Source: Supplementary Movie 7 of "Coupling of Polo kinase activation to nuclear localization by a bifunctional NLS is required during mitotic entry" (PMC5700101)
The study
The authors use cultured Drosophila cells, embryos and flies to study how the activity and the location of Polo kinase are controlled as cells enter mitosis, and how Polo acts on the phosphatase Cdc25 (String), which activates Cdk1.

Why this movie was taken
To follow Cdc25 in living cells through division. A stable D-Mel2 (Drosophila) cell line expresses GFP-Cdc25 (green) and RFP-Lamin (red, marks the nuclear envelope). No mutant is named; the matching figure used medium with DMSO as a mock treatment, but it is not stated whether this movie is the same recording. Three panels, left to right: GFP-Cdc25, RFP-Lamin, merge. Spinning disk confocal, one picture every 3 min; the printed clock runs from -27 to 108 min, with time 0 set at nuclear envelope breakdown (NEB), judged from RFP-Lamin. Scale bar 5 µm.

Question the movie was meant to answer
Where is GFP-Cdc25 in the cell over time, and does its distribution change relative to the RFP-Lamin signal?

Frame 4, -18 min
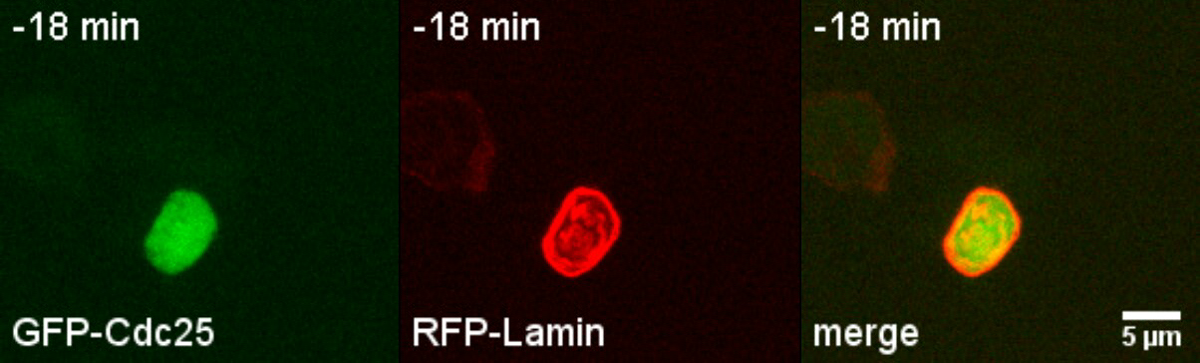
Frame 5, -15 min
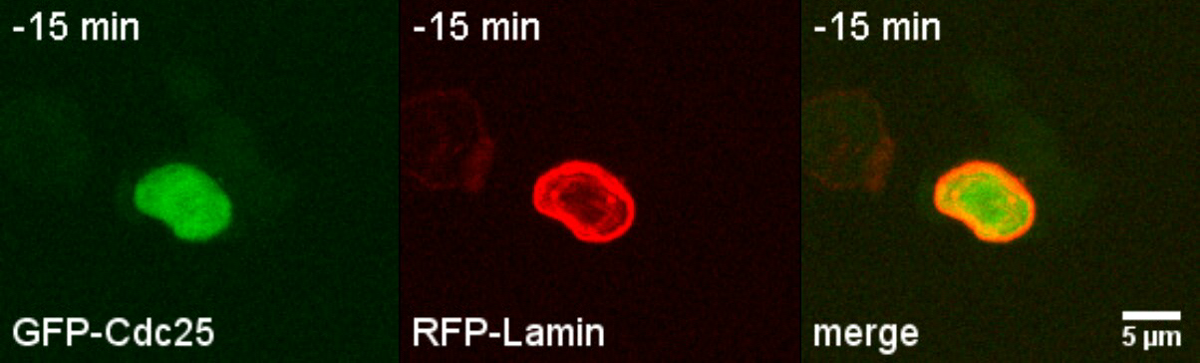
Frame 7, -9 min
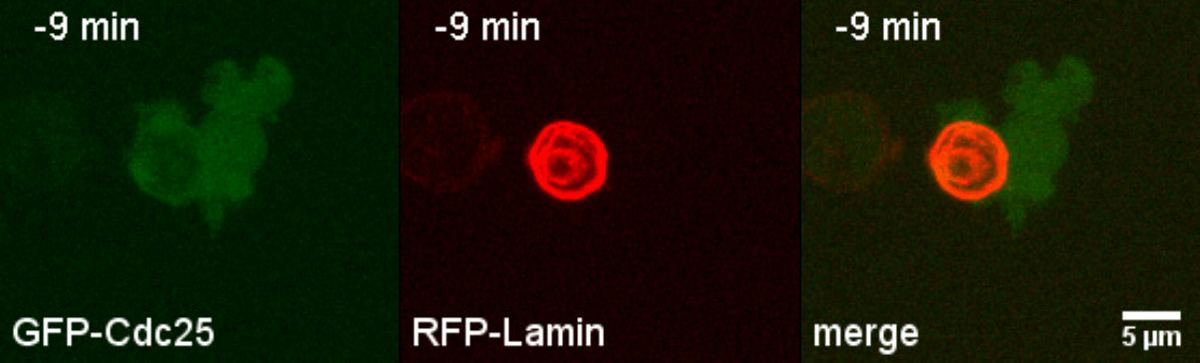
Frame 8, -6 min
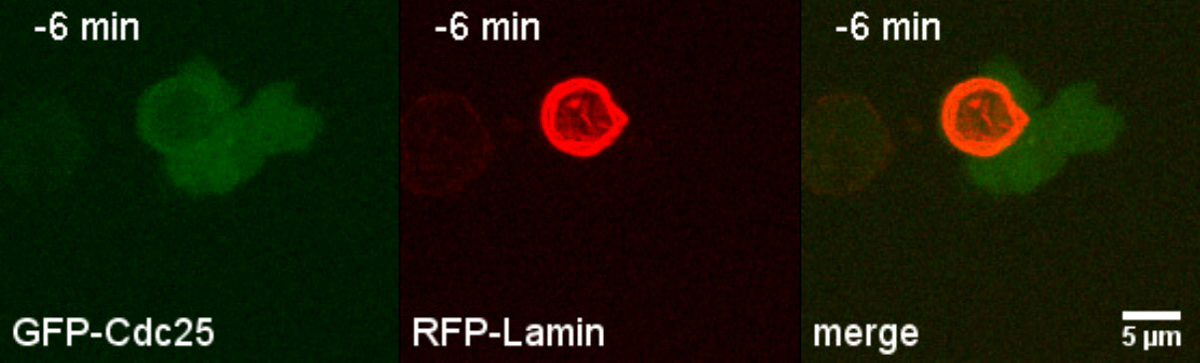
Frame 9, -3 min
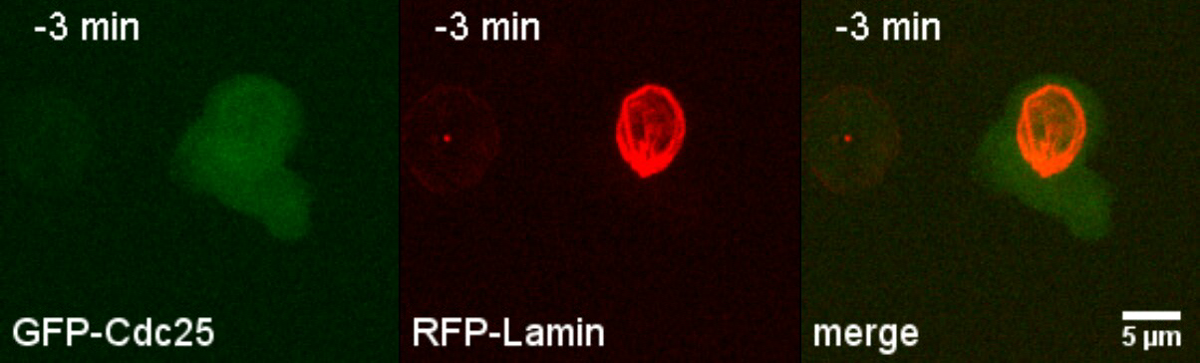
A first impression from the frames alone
Cdc25 exit accelerates sharply and overshoots to a reversed gradient before the lamina opens. Frames: nuclear Cdc25 falls by about a tenth by -15 min, by about a third by -12 min, then loses about three quarters of the remainder by -9 min. The nucleus stays dimmer than the cytoplasm at -6 min within a continuous rim. The fractional loss grows at each step, which one constant leak would not produce, and a leak could not reverse the gradient. Inference: exit is driven by something that itself ramps up, such as a kinase feedback loop switching import, export or retention. Relocation before breakdown is what the movie was made to test; the acceleration and the overshoot are the less expected parts. Three time points in one section of one cell make this suggestive only.

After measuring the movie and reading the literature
Cdc25 leaves the nucleus slowly, then abruptly
In the two filmed fly cells, Cdc25 seeps out of the nucleus shortly before division and then drains within about three minutes until the nucleus is dimmer than the cytoplasm, a course that the source paper already plots for ten cells and explains by Polo and Cdk1 reinforcing each other.

The decisive tests of cause cannot be run on these movies: there is no inert nuclear reporter, no Cdk1 read-out and no sampling faster than 3 min. What can be tested is the time course, and it holds, with limits.

Before division, fly cells keep Cdc25 in the nucleus. In the main cell nuclear GFP falls by 9%, 28% and 72% in successive steps from -18 to -9 min, a pattern that survives changes of mask. The nucleus is then dimmer than the cytoplasm: below one at -9 under all nine segmentation settings, and at -6 under eight of nine (0.78-1.02). The lamin rim has no gap, the neighbouring cell is steady and no nuclear pixel is saturated.

Three things count against a clean reading. Total cell GFP varies by up to 28% between frames. The reversal is lost again at -3 although the rim is closed. The lamin panel shows folds that are absent from Fig. 4a of the same cell, so the movie is probably a projection, not the single section the reader assumed.

Movie 8, with the same disc in every frame, gives losses of 29, 22, 19, 72 and 12% and a nucleus at 0.41 and 0.34 of the cytoplasm at -6 and -3 min. Late fast loss and reversal therefore occur in 2 of 2 cells. Loss growing at each step occurs in 1 of 2. A closed lamina could be checked in only one cell. A slow phase followed by one jump describes both cells at least as well as a ramp.

Leak alone is a poor explanation. An NLS reporter leaks through an intact lamina in chicken cells but ends evenly spread. The paper's Polo-inhibited cells behave similarly: Cdc25 disperses over more than an hour and never becomes more concentrated in the cytoplasm. Polo-dependent transport is thus well supported by the paper; Cdk1 feedback as the reason for the acceleration is plausible but unmeasured. Whether import, export or retention changes is unknown.

None of this is new in substance. Fig. 4c plots ten cells falling slowly, then fast, to about 0.19, with partial return at breakdown. Fig. 7 draws Cdk1 reinforcing Polo-dependent relocalization, which is the reader's inference. In human cells cyclin B1 relocalization becomes gradual in the same way when Plk1 is inhibited. What is left is small: in Movie 8 Polo enters gradually while Cdc25 exit jumps, a possible hint of a second trigger.

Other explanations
1. One abrupt switch or two phases, without a ramping cause (about 40%). In the main cell a single onset with one rate fits to an rms of 4.6% of start (onset -12.75 min, 0.65 per min), but uses 3 free parameters on 4 points, so the fit is weak evidence; it misses the -15 min loss, when cytoplasmic GFP is already visible. The Movie 8 fit (6.3%) used the earlier, inconsistent masks and is not relied on. The consistent masks show slow loss and then one jump, which favours two phases.
2. General loss of pore selectivity as sole cause (about 10%). An NLS reporter leaks through an intact lamina in chicken cells but ends evenly spread, as Cdc25 does under BI 2536; N/C 0.34-0.41 is hard to reach passively. Volume exclusion could explain the main cell's mild 0.8-0.9. Leak may contribute to the slow phase or to the return at -3 and 0.
3. Focus, bleaching, display scaling (under 5%): the neighbour is steady, but total GFP varies by up to 28% between frames.
4. Destruction of nuclear Cdc25 (under 5%): cytoplasm gains as the nucleus loses, though total GFP declines towards 0 min.

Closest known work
Nearest: PMC5700101 (opened; the source): same cell, same curve in ten cells, same feedback model. Left as new: only the per-step rates in two cells.
PMC11962124 (opened, passages): in HeLa cells cyclin B1 relocalization follows Cdk1 activation from about 30 min before breakdown, and is slow and gradual with Plk1 inhibited; same logic, different protein and species.
PMC8823707 (opened, passages): 3xGFP-NLS leaks through an apparently intact lamina in chicken DT40 cells and ends evenly dispersed; bears on the leak rival.
PMC2909920 (opened, passages): human Cdc25C phospho-forms are nuclear, chromosomal or centrosomal from prophase; different behaviour.
PMC10355831, PMC6287978 (title and abstract only): Plk1-driven pore disassembly; interlinked mitotic switches.

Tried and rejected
Movie 8 was measured three times. Automatic masks were off-centre at -6 and followed the cell from 0 on. Small discs at local minima (N/C 0.53, 0.24; losses 31, 22, 21, 64, 48%) mixed two mask rules and picked dark spots. One disc size in all frames replaces both. Movie 8 has 0.5% saturated nuclear pixels at -18, so its first loss may be slightly understated. The green rim at -9 and -6 was dropped: green is also higher by 4-10 levels at cytoplasmic lamin puncta, so red bleed-through is possible; bleed-through from lamin above the nucleus would hide, not create, the reversal. Movie 3 has Polo-GFP, so cannot test Cdc25.

